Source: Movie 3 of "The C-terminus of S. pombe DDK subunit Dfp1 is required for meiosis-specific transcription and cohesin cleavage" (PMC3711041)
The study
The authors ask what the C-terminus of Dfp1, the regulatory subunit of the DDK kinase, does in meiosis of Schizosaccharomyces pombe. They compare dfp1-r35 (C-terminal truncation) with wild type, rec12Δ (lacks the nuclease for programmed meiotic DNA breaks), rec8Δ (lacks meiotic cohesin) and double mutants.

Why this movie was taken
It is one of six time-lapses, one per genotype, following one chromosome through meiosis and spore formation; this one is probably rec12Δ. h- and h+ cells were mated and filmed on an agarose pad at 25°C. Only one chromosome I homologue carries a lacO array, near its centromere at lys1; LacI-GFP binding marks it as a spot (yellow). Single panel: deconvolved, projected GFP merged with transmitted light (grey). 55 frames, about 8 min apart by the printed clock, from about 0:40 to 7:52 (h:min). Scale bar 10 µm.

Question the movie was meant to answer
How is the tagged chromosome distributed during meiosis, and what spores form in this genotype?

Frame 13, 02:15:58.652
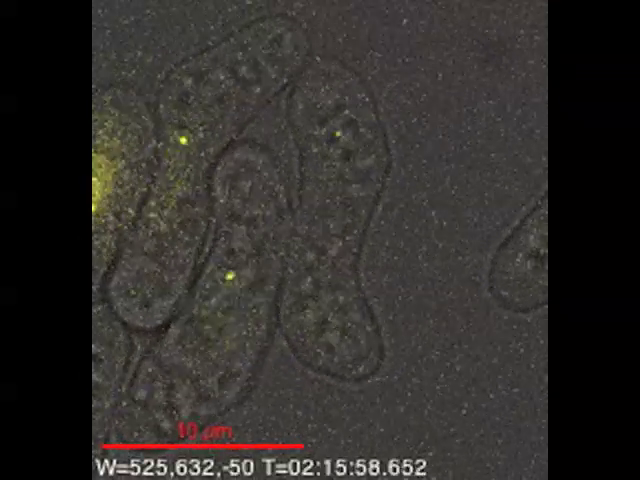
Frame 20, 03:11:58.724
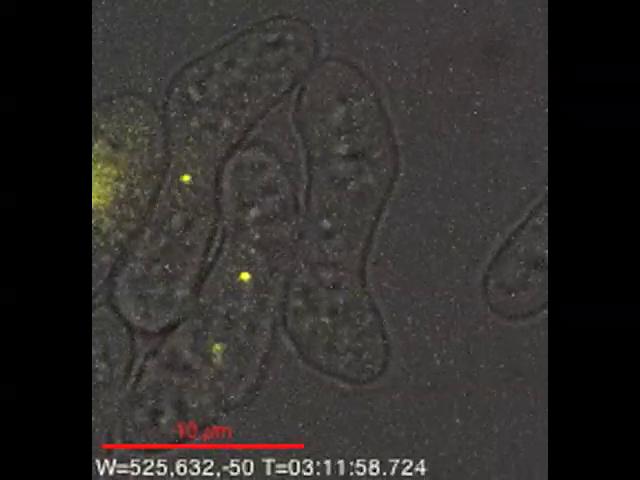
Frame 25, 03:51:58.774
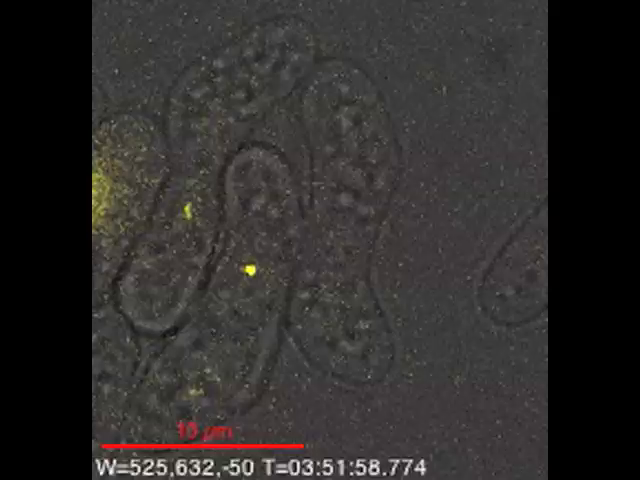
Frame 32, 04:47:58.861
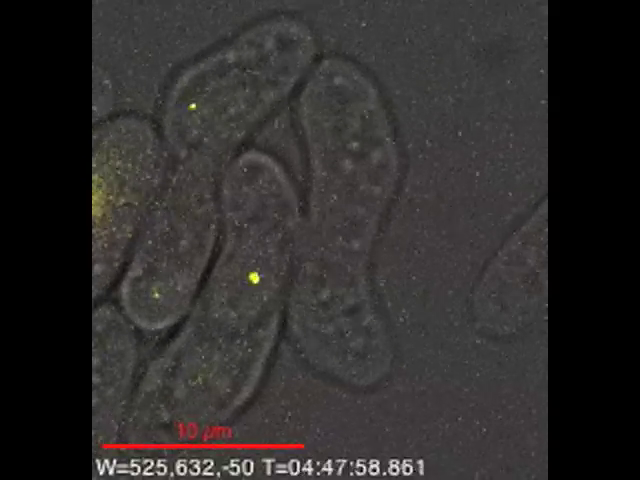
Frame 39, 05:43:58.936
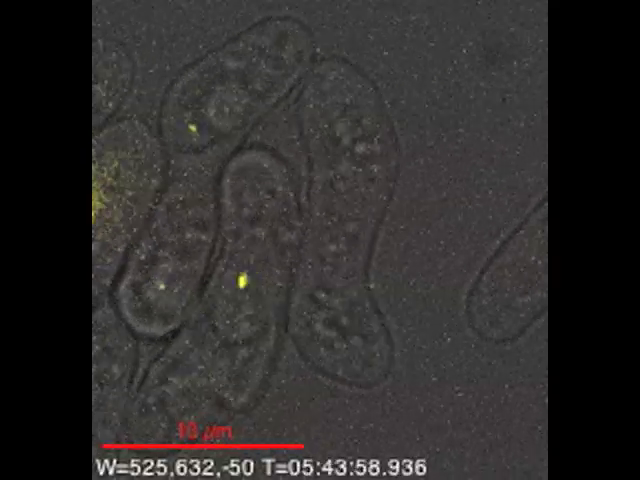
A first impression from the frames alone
Sisters part symmetrically from mid-cell in what looks like a first, equational division. Frames: the focus is double at 04:08. At 04:15 it is near mid-cell, with a possible much fainter speck about 2 µm toward the lower arm. By 04:31 weak foci lie in both arms, about 9.6 µm apart, each about 4.8 µm from the starting position. Inference: one long central spindle probably separated the sisters. A meiosis II spindle would be expected inside one daughter nucleus, in one arm. No earlier division or focus-free patch was seen. Established: sisters normally co-segregate at meiosis I. A neighbour in the same field kept its sisters together, so two opposite outcomes may coexist in one genotype. Failure to cleave Rec8 does not readily explain this one.

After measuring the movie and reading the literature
Sisters part, but which division is unproven
In one of two mutant yeast zygotes followed in this film, the two copies of a tagged chromosome do part into opposite arms of the cell, but a faint possible second nucleus seen about 50 minutes earlier leaves open whether this was an abnormal first division, which the paper already counts, or the ordinary second one.

The test that would settle this, a spindle or DNA marker before 04:15, cannot be run on these files. What follows concerns one zygote of two followed in one film.

The film shows dfp1-r35, not rec12Δ: the supplement prints its frame-4 still as Movie 2, and Fig. 5A uses the same field.

The parting of the sisters is real. In the curved zygote a single, often double, focus lies near mid-cell until 04:15. It is not detected at 04:23. From 04:31 one weak focus lies in each arm, 9.4 µm apart, peaking at 10.2 and relaxing to 7.9 µm. Each daughter is dimmer than the parent and the two are similar, as expected of two sisters, while the other zygote's focus stays bright and undivided.

Which division it was is not shown. The first reader named a refuter, an untagged second nucleus before 04:15, and saw none. There is a candidate. At 03:28-03:44 a diffuse, focus-free patch appears in the upper arm, about 5.5 µm from the tagged focus. It has the largest brightness rise of 28,649 position-by-time tests, and the same test recovers the other zygote's known untagged nucleus. But its z of 5.0 is not exceptional: chance values reach 3.9 before frame 25 and 5.2 in later frames. The focus moves away as the patch appears, yet moves back two frames later, which looks as much like oscillation as anaphase. After frame 25 a faint nucleus could not be seen at all, since the known one fades as well.

Distance does not decide either. Sisters reach 8.0 and 5.5 µm in two wild-type zygotes at meiosis II and 12.1 µm in one rec8Δ zygote at its apparent first division; this cell lies between. The late image seems to hold four rounded bodies, two with foci, which fits two divisions but not their order.

I put meiosis II after a reductional meiosis I at about 55%, and an equational meiosis I at about 40%. The division number is inferred and any molecular cause is untested.

Either way little is new. The assay was built to separate reductional from equational first divisions. The authors score 19.44% of 36 dfp1-r35 cells as equational at meiosis I beside a reductional majority (Tables S5/S6; Fig. 5B), so opposite outcomes in one genotype are already tabulated. Similar equational divisions are reported in other mutants. What remains is a caution for this cell: foci ending in opposite arms do not alone prove an equational first division.

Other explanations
1. Equational meiosis I (about 40%). For: near mid-cell start, equal 4.8 µm excursions, both arms, 10.2 µm maximum lying between WT meiosis II (8.0 and 5.5 µm, n = 2) and rec8Δ first split (12.1 µm, n = 1); the paper scores 19.44% of 36 dfp1-r35 cells this way. Against: the earlier untagged patch; about 2 h from the end of nuclear sweeping (about frame 12) to the split, whereas the other zygote's untagged nucleus was apart by about frame 19.
2. Two unrelated specks after focus loss at frame 29 (under 5%). Against: both persist and are similarly bright.
3. The patch is noise, autofluorescence or compression (about 40% that it is not a nucleus; this feeds rival 1). For: a check chance level. Against: largest absolute rise of 28,649 tests, and the test finds a known untagged nucleus.
4. rec12Δ genotype: rejected. The PDF still for Movie 2 (dfp1-r35) has the clock of this movie's frame 4, 01:03:58.543.

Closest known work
Nearest, opened: PMC3711041, the source: same assay, genotype and field, equational first divisions tabulated at 19.44% of 36. What is left as new is only the ambiguity of this one cell.
PMC8061696 (opened, passages): one-homologue GFP centromeres in S. pombe; sister centromeres often bi-orient and split transiently at meiosis I; equational segregation very frequent in rec12Δ sgo1Δ. Different genes.
PMC10994779 (opened, passages): imr1-GFP on one homologue; 34.6-74.3% equational meiosis I in psm3 acetylation mutants. Same phenotype, different gene.
PMC2994640 (abstract in search only, not opened): casein kinase 1 and Cdc7-Dbf4 act on Rec8 cleavage in budding yeast.

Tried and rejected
Spindle length as proof of either division: rejected; 10.2 µm exceeds 2 of 2 WT meiosis II zygotes (8.0, 5.5) and is below 1 rec8Δ first split (12.1). The focus jump at frame 22 as anaphase: withdrawn, since it reverses at frame 24. Absence of a second nucleus after frame 25: uninformative. An earlier faint patch near (150,207): not used, as it lies beside a very bright cell (z 3.3). Kymograph: shows drift, jump and split, not decisive.

